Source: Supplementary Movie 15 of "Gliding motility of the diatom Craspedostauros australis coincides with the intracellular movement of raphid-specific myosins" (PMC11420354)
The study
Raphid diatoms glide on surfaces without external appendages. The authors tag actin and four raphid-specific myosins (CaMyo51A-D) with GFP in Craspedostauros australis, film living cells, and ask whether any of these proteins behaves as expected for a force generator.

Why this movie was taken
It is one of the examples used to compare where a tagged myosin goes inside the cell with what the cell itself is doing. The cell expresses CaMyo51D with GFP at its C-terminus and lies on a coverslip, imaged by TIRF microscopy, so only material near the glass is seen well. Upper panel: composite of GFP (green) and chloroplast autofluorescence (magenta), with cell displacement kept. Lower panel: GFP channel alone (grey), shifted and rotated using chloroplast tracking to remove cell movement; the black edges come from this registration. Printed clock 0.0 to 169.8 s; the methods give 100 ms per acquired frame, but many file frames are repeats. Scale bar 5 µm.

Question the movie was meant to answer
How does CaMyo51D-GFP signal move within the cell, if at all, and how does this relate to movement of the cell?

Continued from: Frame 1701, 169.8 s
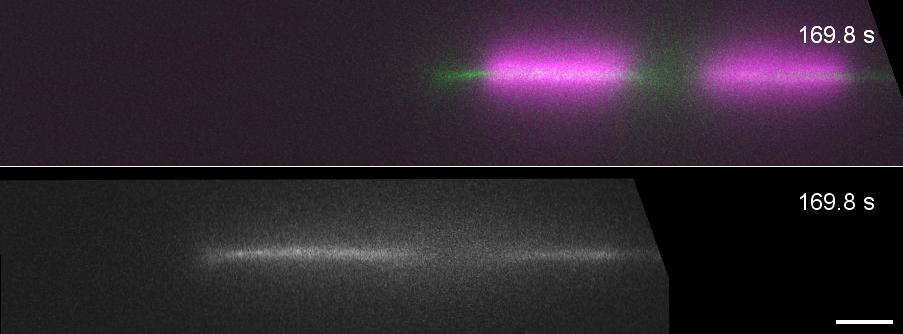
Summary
*Craspedostauros australis* is a rigid diatom that glides as a unit. In the prevailing model, myosins on actin beneath the raphe pull adhesive strands against the glass. CaMyo51D-GFP marks two lengthwise branches, probably raphe-associated actin, with a diffuse central haze. The cell first glides slowly toward one pole (up to about 0.3 µm/s), nearly stops by 78.9 s, creeps until about 93 s, then stalls. It reverses at about 112-115 s and reaches roughly 1 µm/s by 117.9 s. The reversed glide slows, almost stops at about 137-146 s, restarts, surges at 159.6-161.1 s, and ends at about 1.1 µm/s, having covered over 30 µm. Along both branches CaMyo51D clusters travel for several micrometres, and their direction changes several times. From about 24 to 60 s they stream from the centre toward both poles while the cell nearly halts. From about 78 s those in the brighter branch turn inward, and around the reversal both branches carry CaMyo51D the same way, opposite to the new glide.

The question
Largely answered for movement, partly for force. CaMyo51D-GFP moves along both branches at about 0.2 to 2 µm/s, in either direction. At the start, trailing-branch clusters run poleward, against gliding. During the slowdown the leading branch also runs poleward, so the two halves oppose each other, fitting a tug-of-war. From about 112 s the new leading branch runs inward and from 114 s the other runs poleward, just before and during the launch, and opposite to it. Rearward streaming then recurs through the fast glide in the leading branch, and in the trailing branch in single runs, the clearest at 143-154 and 163.5-168.6 s. This fits a force generator. Three things argue against a simple one: at 79-98 s clusters move with the creeping cell, poleward runs of about 0.9 µm/s at 69-79 s do not move it, and leading-branch grains often outrun the cell two- to threefold, so many are not anchored to the glass. Passive carriage by other motors remains possible. Cluster brightness does not predict speed.

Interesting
1. Direction switches precede the change in cell movement. The brighter branch turned inward at about 78 s, some 35 s before the cell reversed, and at 112-115 s the clusters moved about 3 s before the shell. Motor direction may set the force balance while adhesion decides when the cell yields. High confidence in the order here, low in cause; test by aligning many reversals with traction measurements.

2. Each branch carries runs both ways, and at 112.5-116.4 s an outward cluster meets an inward group in the same branch. A one-way motor would need oppositely oriented filaments, or carriage. High confidence in the movement, low in the mechanism; test with filament-polarity electron microscopy and two-colour imaging of CaMyo51D with another myosin.

3. The brighter branch switches: the original trailing branch was about 1.2 to 1.4 times stronger, but falls to about 0.6 of the other by 156 s. Motors might be swept rearward, but the chloroplasts shift the same way, less strongly, so tilt or illumination explains part of it. Low confidence; test with a uniform raphe or membrane marker.

